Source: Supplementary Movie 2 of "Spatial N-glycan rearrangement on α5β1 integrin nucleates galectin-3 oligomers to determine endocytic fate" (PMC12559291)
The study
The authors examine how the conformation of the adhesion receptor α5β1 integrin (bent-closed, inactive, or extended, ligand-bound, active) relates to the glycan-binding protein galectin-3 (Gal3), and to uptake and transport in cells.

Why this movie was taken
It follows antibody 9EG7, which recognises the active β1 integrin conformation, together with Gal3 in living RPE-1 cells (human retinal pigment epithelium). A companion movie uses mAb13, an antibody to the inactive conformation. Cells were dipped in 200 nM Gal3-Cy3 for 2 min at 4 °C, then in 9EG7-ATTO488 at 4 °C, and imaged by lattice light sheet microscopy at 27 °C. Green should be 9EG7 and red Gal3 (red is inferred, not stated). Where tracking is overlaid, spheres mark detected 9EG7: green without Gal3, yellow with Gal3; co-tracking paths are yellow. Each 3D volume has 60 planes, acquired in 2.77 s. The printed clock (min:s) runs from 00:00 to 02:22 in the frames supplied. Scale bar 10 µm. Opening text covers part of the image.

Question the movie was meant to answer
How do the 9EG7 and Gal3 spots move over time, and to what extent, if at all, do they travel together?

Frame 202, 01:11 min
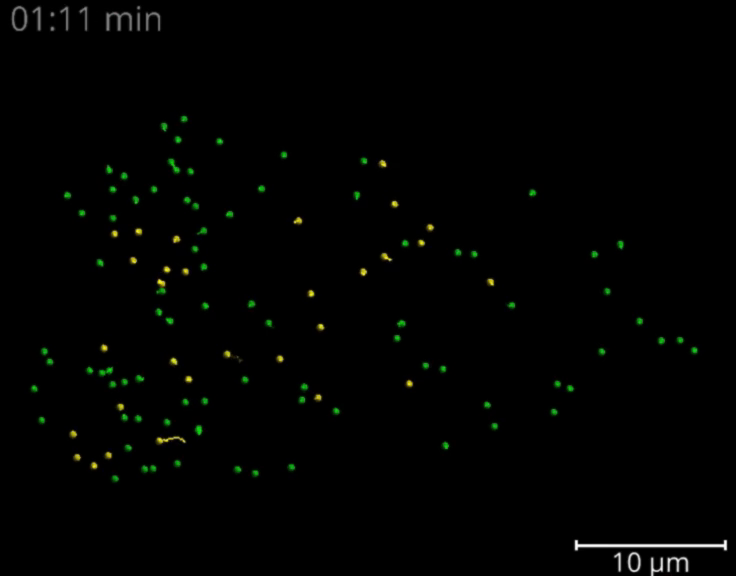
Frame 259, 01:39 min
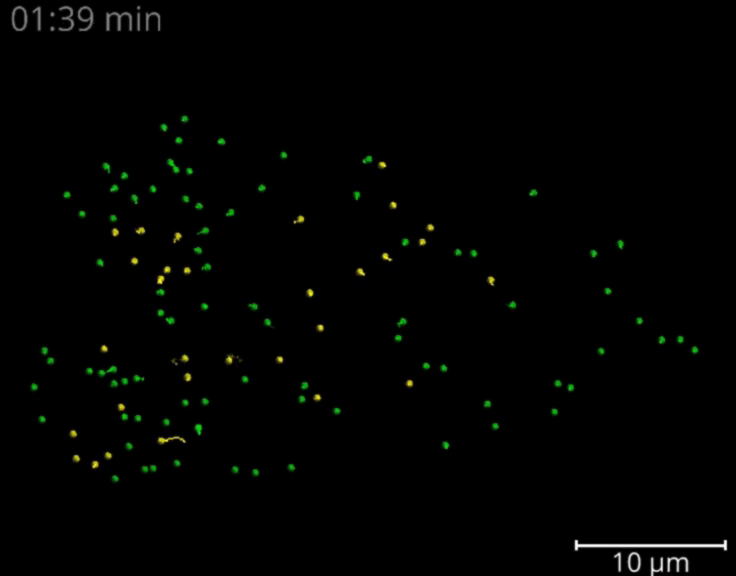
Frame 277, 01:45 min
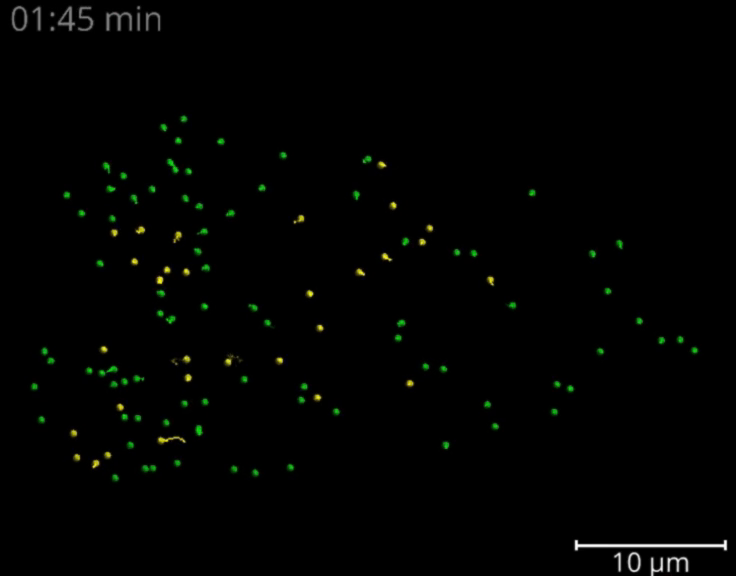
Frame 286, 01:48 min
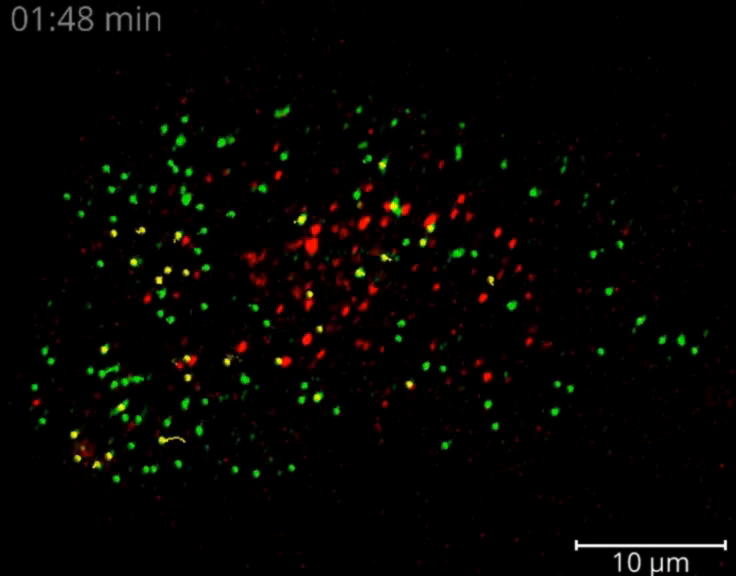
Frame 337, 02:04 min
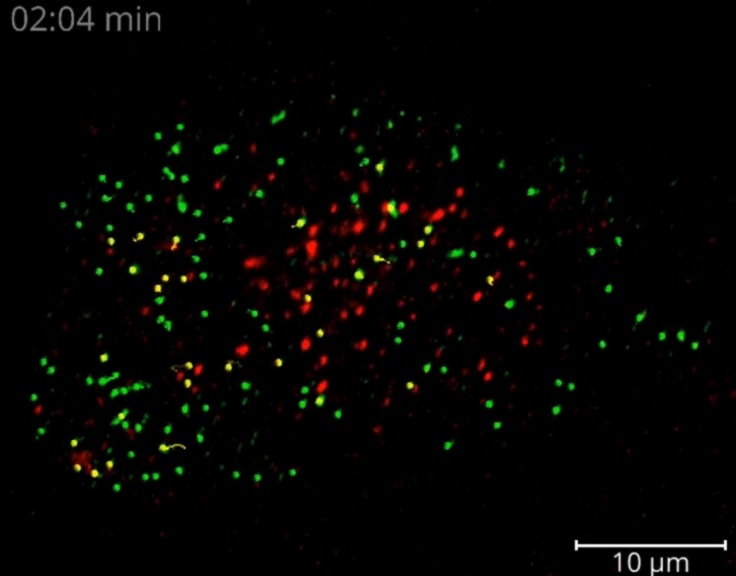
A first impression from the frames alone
Three neighbouring Gal3-positive integrin sites lie in one strip where much of the visible mobility is concentrated. Seen: the wandering integrin spot (path from about 00:49, later a tangle of short excursions), the spot that steps inward at about 01:20-01:32, and the Gal3 punctum that runs off after 01:51 all start at three neighbouring sites in one strip only several micrometres long. Most of the roughly 110 detected spots elsewhere barely move. The displacements point in different directions: one spot creeps toward the left margin, another steps away from it, and the Gal3 punctum leaves obliquely. Inference: this may be a local trafficking corridor, such as a bundle of microtubules or a zone of loosened cortical actin, where endosomes and integrin carriers are pulled both ways. The notes treat the events singly, so their clustering is unexplained. With so few events, chance clustering is possible.

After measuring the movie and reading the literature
Three moving integrin/galectin spots close together, probably by chance
In one cell, two restless integrin spots and one galectin-3 punctum that runs off lie within about 7 µm of each other, but three other integrin spots in the same strip sit still and no transport track was imaged, so a local transport corridor is not shown.

First, what could not be tested: there is one 9EG7/Gal3 cell, no cytoskeletal marker, and raw channels are hidden at the step. A corridor therefore cannot be established here.

In this RPE-1 cell active β1 integrin, marked by 9EG7, is nearly still. Of 112 long tracks the median RMS excursion is about 0.05 µm. The first reader noticed that exceptions gather in a strip below the central Gal3 group.

Part of that is right. The two largest-RMS tracks of the 112, both Gal3-positive, are 3.6 µm apart (net 0.82 and 0.57 µm), and the longest of 49 linked Gal3 runs, 2.75 µm, leaves from the same line.

Other parts fail. The third integrin site does not move (rank 62); only a Gal3 punctum beside it leaves, and that punctum was not there in frames 98-148. In all, 3 of 5 integrin spheres in the strip are still. The longest 9EG7 excursion, about 1.3 µm, lies 5 µm below. The stepping spot ends over Gal3 with almost no green: a linking error, or lost antibody signal.

Is the grouping more than chance? For a set chosen by eye, shuffling gives 0.047 for the top two, 0.09 among Gal3-positive spots only, 0.19 for the top three, 0.01-0.03 with the Gal3 runner, and 0.0013 if collinearity is also asked for. The tailed spot is close enough that adding it leaves p at 0.014, so a patch remains possible. Mobility is weakly clustered over the field without the strip movers, though not among yellow spots alone, and also in the mAb13 movie.

Depth adds one fact. The final tilt places the three sites at similar height, 0.3-0.5 µm off the main plane, and excursion correlates with this offset (rho -0.50; only -0.26 from the early tilt). Spots off the plane may be freer. But offset does not explain the lateral clustering, and still spots nearby share it.

A corridor would predict runs along the strip. The integrin spots show a hop and a jitter, and the Gal3 punctum leaves obliquely. Endosomes that wait and then run are known, in RPE cells too (PMC3167862), as is confined α5β1 (PMC5634555).

The paper plots 9EG7 co-tracks as one slow population, with no spatial analysis that I found; supplementary figures were not available. The neighbouring events are mostly real as displayed; their common cause is unshown. Mapping the authors' 3D tracks by height and position over their ten 9EG7 cells would decide.

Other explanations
(a) Shared height, not a lateral corridor (about 20%). In the final 30° tilt, three sites lie -0.45, -0.48 and -0.29 µm off the main plane of spots (2nd, 1st, 9th percentile); RMS correlates with offset over 109 tracks (rho -0.50, p=3e-8; green -0.43, yellow -0.50). Gal3-positive spots are more offset (p=0.0006). Against: |offset| does not correlate (rho 0.13, p=0.16), so only one side matters; the early tilt is weaker (rho -0.26, p=0.007; sites at 5th, 22nd, 13th percentile); still spots (189,380) and (318,398) are also offset (-0.36, -0.31); Moran's I of mobility is unchanged after regressing out offset (0.15); the moving tailed spot's end position is only -0.16. Which side is dorsal is unknown, and the Gal3 punctum's own depth was not measured.
(b) Local patch of higher mobility, about 7 µm across, including the tailed spot (about 13%): for, p=0.014 with the tailed spot; against, three or more integrin spheres inside it are still, post hoc, one cell. Its cause could be loosened cortex or another.
(c) Microtubule corridor (about 7%): for, collinearity and the tailed spot's path running roughly parallel; against, no integrin run along the strip axis, runner leaves at about 32°, no marker.
(d) Other (about 5%).
Separate question: tracking error for the stepping spot alone, about 50%; loss or bleaching of antibody would look the same. It can coexist with any of the above. View drift in frames 151-285 is excluded.

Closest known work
Nearest: PMC3167862 (opened by passages). Rab5 early endosomes in HeLaM and RPE cells mostly move short distances, sometimes switch to long runs, along stationary microtubules. Same: a still punctum that suddenly runs. Differs: no Gal3 or integrin; no local mobile zone in the passages read.
PMC5634555 (opened by passages): α5β1 single-particle tracking on HeLa, mostly confined, mobility raised by Gal3. Differs: surface diffusion, no mapping within the cell in the passages read.
PMC12559291 (opened): the source; slow 9EG7/Gal3 co-tracks in bulk.
PMC11430376 (opened by passages): Gal3-driven α5β1 uptake into peripheral endosomes in RPE-1, immunofluorescence.
PMC5603536 (abstract only): live ecto-tagged β1 integrin.
Left as new: only the co-location of three events in one cell and an offset-mobility correlation in one cell; neither is established.

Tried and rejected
View drift: common motion <=1 px. Mobility confined to the strip: not so, tailed spot below it and Moran's I without the strip movers. Refutation route 'different depths': not met, the sites agree within about 0.2 µm, early tilt less clear. Height as full cause of clustering: rejected, residual Moran's I unchanged. First depth fit included lost tracks; redone with a completeness filter. Early-window link missed the visibly moving tailed spot, so it failed its positive control and is not used; peaks near it were listed frame by frame. Literature: five searches found no report of such a strip. Shuffling the three 9EG7 movers with the tailed spot, without the Gal3 runner, was not run.

